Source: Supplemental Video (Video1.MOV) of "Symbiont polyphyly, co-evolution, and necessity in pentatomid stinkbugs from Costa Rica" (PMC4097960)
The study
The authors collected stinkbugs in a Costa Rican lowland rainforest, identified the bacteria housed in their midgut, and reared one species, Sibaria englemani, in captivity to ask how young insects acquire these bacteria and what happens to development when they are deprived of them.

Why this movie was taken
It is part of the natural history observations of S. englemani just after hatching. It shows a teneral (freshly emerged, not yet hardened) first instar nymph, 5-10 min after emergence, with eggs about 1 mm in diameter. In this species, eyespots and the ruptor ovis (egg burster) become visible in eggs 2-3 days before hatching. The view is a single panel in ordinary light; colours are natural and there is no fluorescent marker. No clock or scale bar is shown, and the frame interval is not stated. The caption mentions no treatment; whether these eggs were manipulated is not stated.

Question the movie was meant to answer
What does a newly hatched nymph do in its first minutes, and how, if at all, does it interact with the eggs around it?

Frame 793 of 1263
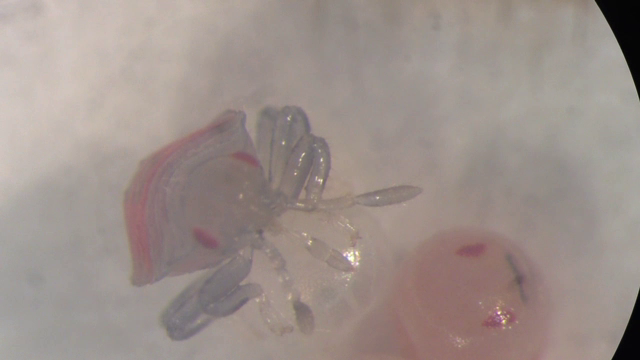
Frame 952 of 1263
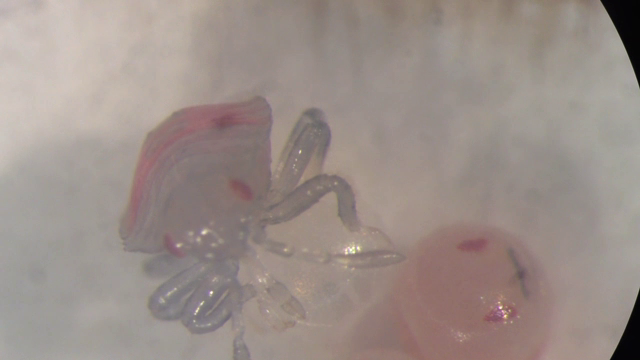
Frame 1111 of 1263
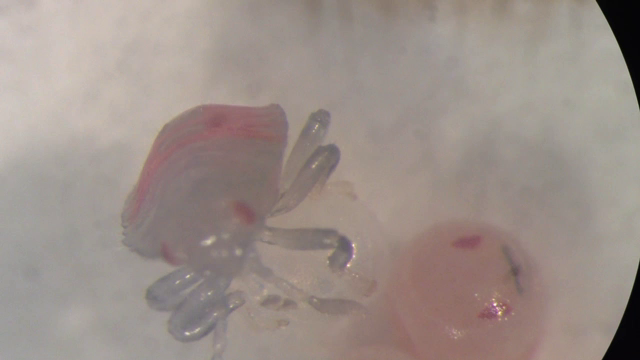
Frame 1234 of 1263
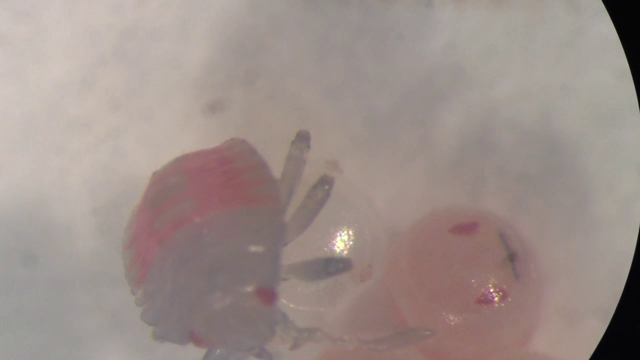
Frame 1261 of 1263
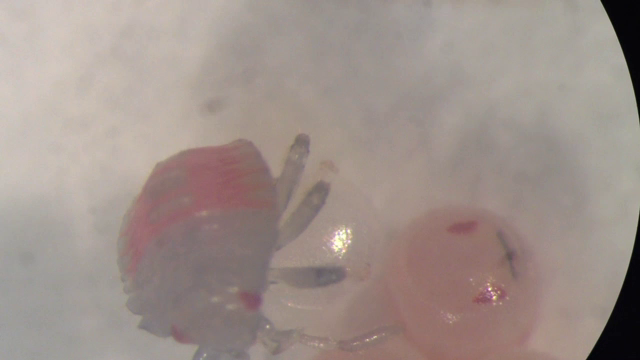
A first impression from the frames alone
Rostrum tip stays at one spot on or above the hatched shell while head, legs and one antenna keep moving. Seen: across these frames the tip keeps nearly the same place over the shell while the head creeps and sways, the foreleg re-steps and the near antenna reaches and withdraws. In earlier moves (about 205-289, 475-793) the tip travelled with the head, so holding it still is not a fixed property of the appendage. Known: many pentatomid hatchlings take symbionts by probing smeared eggshells. Inference: the nymph may probe its own empty shell within minutes of hatching, while still teneral, with the antenna exploring separately. If so, the spent chorion could be an inoculum source before the nymph aggregates on the whole clutch.

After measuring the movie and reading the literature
Newly hatched stinkbug holds its beak on eggshell
Minutes after hatching, one stinkbug nymph kept its beak tip over almost one spot of an empty eggshell while its head moved, which fits the eggshell probing the authors filmed this movie to show.

What cannot be tested comes first. This is a top view of one nymph, so contact of the beak with the shell, extension of the stylets, uptake of bacteria and whose shell it is are all unseen. The second movie does not help: none of its four nymphs shows a beak tip that can be followed.

What is seen is real. Many stinkbug mothers smear gut bacteria on their eggs and the hatchlings take them up by mouth. In this movie the tip of the segmented midline appendage, the beak, stays over one spot of an empty shell. With stage drift removed by following the neighbouring egg, the tip ranges over only 3.5 by 4.3 px in frames 979-1090, while the upper eye ranges over 16.2 by 11.8 px. The stay continues to about frame 1147, by which time that eye has shifted 34 px downward and the near part of the beak has swung round the tip. My first head track had followed a mark on the abdomen; it was withdrawn and both eyes were tracked again.

Some measurements soften the claim. From 937 to 979 the tip itself moves by about 8 px. The lower eye shows almost no net shift in 979-1090, so in that stretch the head mainly sways and turns. The hold ends at about 1150. The first reader's contrast with earlier frames is only partly right: the tip is carried with the head at 541-649, but not at 769-817, and it stays near one place at 895-919.

Probing of the shell is the best reading (about 0.85). Propping by a soft beak or hovering are not excluded.

The paper already says this. The caption of this very movie calls it chorion probing by a teneral nymph 5-10 minutes after emergence, Results report 1-6 hours of probing with PCR support, and Figure 11D shows siblings probing egg surfaces. The other figures on nymphs and deprivation (6, 7, 9, 10, 12) do not plot beak position. The nearest outside result is Plautia stali, whose newborns suck the egg surface for about 30 minutes immediately after hatching.

What remains beyond print is a measured hold in one animal and the untested idea that the spent shell, probably its own, is the first source. The report that nymphs removed within 10 minutes lacked symbionts speaks against so short a bout being enough. The finding is genuine but ordinary: it is the stated subject of the movie.

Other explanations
1) Tip hovers and is still only in projection, about 0.1: top view cannot exclude it; the shaft swinging about a steady tip while the upper eye moves tens of px argues against.
2) Propping or sticking of a soft labium while the nymph climbs, about 0.15 as sole cause; can coexist with probing and is not separated by any test here.
3) Drift or duplicated frames, below 0.02: drift removed, eyes and antenna move in the same frames.
4) Appendage is an antenna or leg, about 0.02: both antennae and both forelegs are seen separately.
5) Uptake of moisture or egg residue, not bacteria: cannot be separated from symbiont uptake.

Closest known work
Nearest: PMC4097960 (source, passages and figures opened): same movie, same behaviour, same reading. Left as new: only the measured fixed-tip hold in one nymph and the untested suggestion that the shell is its own.
PMC6544922 (passages opened): Plautia stali newborns suck symbiont-containing excrement on the egg surface for about 30 min immediately after hatching; another pentatomid.
PMC2637841 (passages opened): acanthosomatid newborns probe the egg surface with the proboscis soon after hatching; egg sterilisation stops transmission.
PMC3943947 (passages opened): Halyomorpha halys hatchlings probe the chorion.
PMC7728854 (passages opened): review of egg smearing and oral uptake.
PMC3669201 (passages opened): egg-surface transmission in Adomerus; no rostrum detail in what I read.

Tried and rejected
First head track followed a red abdominal mark: withdrawn and replaced. Automatic tip segmentation after about 1093: spoiled by the antenna, replaced by edge position and zoomed frames. Shaft angle by principal axis: noisy, not used; the swing is read from frames. Phase correlation of shell patches: scattered by up to about 10 px by moving shadows and appendages, so it neither supports nor refutes; straight bright kymograph lines used. Rhythmic tapping: not claimed. Video2 as repeat: tips hidden.

